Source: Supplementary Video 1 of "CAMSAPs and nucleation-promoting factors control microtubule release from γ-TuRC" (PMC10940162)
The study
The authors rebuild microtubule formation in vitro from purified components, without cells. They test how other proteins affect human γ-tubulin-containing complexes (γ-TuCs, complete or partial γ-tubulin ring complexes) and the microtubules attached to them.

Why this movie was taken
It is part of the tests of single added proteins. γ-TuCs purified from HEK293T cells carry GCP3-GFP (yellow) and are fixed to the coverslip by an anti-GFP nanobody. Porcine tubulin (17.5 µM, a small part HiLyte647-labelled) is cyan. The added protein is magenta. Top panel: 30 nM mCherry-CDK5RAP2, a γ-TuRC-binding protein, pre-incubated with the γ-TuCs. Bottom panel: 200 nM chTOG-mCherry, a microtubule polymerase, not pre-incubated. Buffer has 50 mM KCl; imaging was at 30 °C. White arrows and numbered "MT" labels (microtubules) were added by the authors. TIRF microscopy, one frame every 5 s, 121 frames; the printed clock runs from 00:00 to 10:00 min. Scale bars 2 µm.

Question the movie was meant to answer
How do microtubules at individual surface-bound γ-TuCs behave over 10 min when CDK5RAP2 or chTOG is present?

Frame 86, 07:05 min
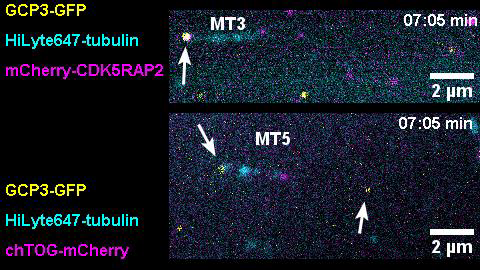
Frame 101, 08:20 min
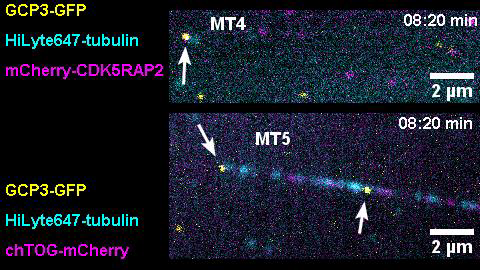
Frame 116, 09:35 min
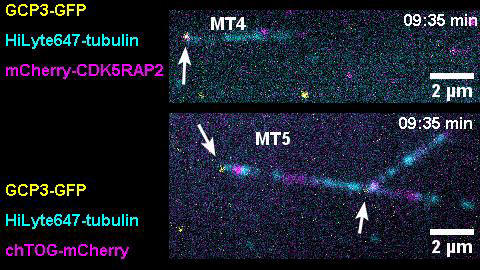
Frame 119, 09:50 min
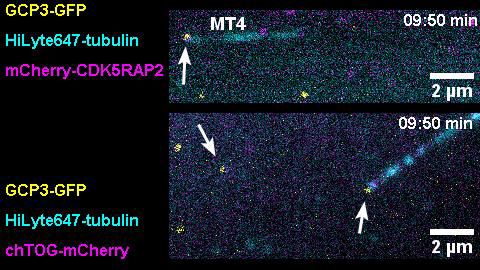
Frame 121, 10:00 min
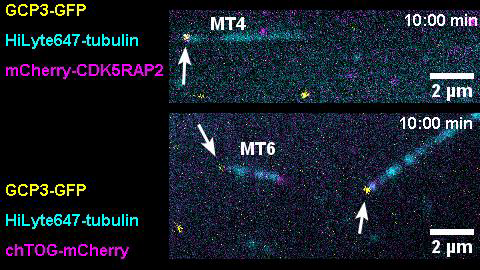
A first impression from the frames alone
A chTOG patch moves steadily toward the anchored, presumed minus end. Seen: a compact chTOG patch lies roughly 1.5-2 µm from the γ-TuC at 08:45-08:50, nearer 1.2 µm at 09:05 and about 0.7-0.8 µm at 09:35, always closer in the frames sampled. It is gone at 09:40, when MT5 is about to be lost. Tubulin speckles near the base stay put, so the patch moves relative to the lattice. Established: chTOG-family polymerases bind tubulin, diffuse on lattices and act at plus ends; they have no motor activity. Inference: the patch may ride the growing plus end of an unseen antiparallel filament, or the end of a shrinking bundled partner, or this may be biased-looking diffusion. A roughly 1 µm/min advance suits slow growth of an overlapping filament better than depolymerization. A patch on MT4 behaved similarly (06:30-06:50).

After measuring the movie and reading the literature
A chTOG clump wanders along a microtubule
In one event, a bright clump of the microtubule-building protein chTOG shifts about 1.3 µm toward the anchored end of a microtubule in 50 seconds, but it backs up in three of ten steps, and its path cannot be told apart from random sliding.

What cannot be settled comes first. Telling diffusion from a weak directional drift needs many chTOG patches on microtubules of known polarity. This movie gives eight linked tracks, one of them long-range, and the index track alone would detect a true drift of 1.6 µm/min only 24% of the time. No other movie could be used: Video 2 is too faint, and Videos 10 and 11 merge chTOG with tubulin.

chTOG speeds growth at plus ends and has no known motor activity, so steady travel to the minus end would be odd. MT5 grows out of its γ-TuC with chTOG on the advancing tip, so its anchored end is the minus end. One bright patch appears abruptly 2.0 µm from the γ-TuC at frame 106 and is at 0.7 µm at frame 116, after touching 0.27 µm. Speckles and surface γ-TuCs hold still.

The movement is not steady. Three of ten steps go outward, the last by 0.43 µm. A symmetric walk gives this net shift 18% of the time; dropping the last step gives p = 0.05. The claimed second case on MT4 is static until MT4 shrinks.

The hidden antiparallel filament fits poorly. Plus ends here grow at 10.8 µm/min, and tubulin beyond 2.1 µm does not rise, though it rises slightly just behind the patch. A shrinking partner should move many micrometres per frame. The patch disappears in the frame when MT5 collapses.

The best reading is a chTOG cluster diffusing on the lattice, about 75%. Family members are known to diffuse on microtubules (cited in PMC5999394), and the authors' 50 nM kymograph shows a zigzagging cluster. The dim chTOG on MT5 has no significant direction, while the same analysis picks up the index patch.

Evidence against: seven of eight tracks end inward, with Wilcoxon p = 0.016. Most shifts are under 0.3 µm, one track sits at a crossing, and without the index track it is six of seven, p = 0.13. A weak inward bias therefore keeps about 12-18%.

Fig. 1h appears to plot this same streak, unmarked and undescribed; Extended Data Fig. 3 does not address it. The event is real, single and probably ordinary. Tracking tens of clusters in the raw data would decide.

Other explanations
1) Weak minus-end-directed bias on a single lattice; about 18%. For: 7 of 10 steps in the index track, 7 of 8 tracks ending inward, Wilcoxon p = 0.016. Against: index track alone p = 0.20; step count p = 0.15; no direction in the dim-signal cross-correlation; no known motor activity.
2) Plus end of an unseen antiparallel filament, the first reader's preferred reading; about 4%. For: net inward movement, and tubulin at 1.1-2.0 µm, behind the patch, rises from 22 to 29 grey levels; frames 113, 115 and 116 are 17-22 above reference just behind it, though that window partly includes the brightening speckle near 1 µm. Against: chTOG plus ends grow at 10.8 µm/min here; a step back of 0.43 µm; no rise at 2.1-2.9 µm (31.0 to 32.1) and a fall at 2.9-5.5 µm, although a filament-sized brightening is visible on the upper microtubule (about 115 to 160). A very short fragment is not excluded.
3) Shrinking end of a bundled partner; about 2%. For: tubulin at 2.9-5.5 µm falls by about 10 grey levels around F106. Against: the fall is gradual and outward of the patch; shrinkage elsewhere covers over 8 µm in one frame; reversals.
4) Drift or display artefact; about 1%.

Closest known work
Nearest opened: PMC5999394 (Geyer 2018, passages), which states that Stu2 and XMAP215 both diffuse on the microtubule lattice, citing Brouhard 2008 and Podolski 2014. Same: non-motor lattice diffusion in this protein family. Differs: yeast and frog proteins, not a bright human chTOG cluster on a γ-TuRC-anchored microtubule. Left as new: only the example itself, and an unproven inward lean. PMC2311386 (id recalled for Brouhard 2008): not in the open collection. PMC4749977 (Alp14, passages): plus-end tracking, no effect on minus ends; no minus-directed motion in passages read. PMC9701203 (Dis1, opened): only a reference-list match. PMC12082346 (Stu2, abstract only): plus-end-directed kinetochore transport. PMC10940162 (source, opened): the event is plotted, not described.

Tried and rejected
Antiparallel filament (tubulin behind the patch, growth-rate comparison); shrinking partner (rate, dimming location); stage drift (speckle and GCP3 centroids); MT4 as a second case (moves only during shrinkage); Video 2 kymographs (signal too weak). Pooling the 15 dim MT5 steps (4 away, 8 toward) and all 58 signed steps did not decide the bias question. Simple unmixing leaves faint bleed of the patch into yellow, so it was not read as GCP3.

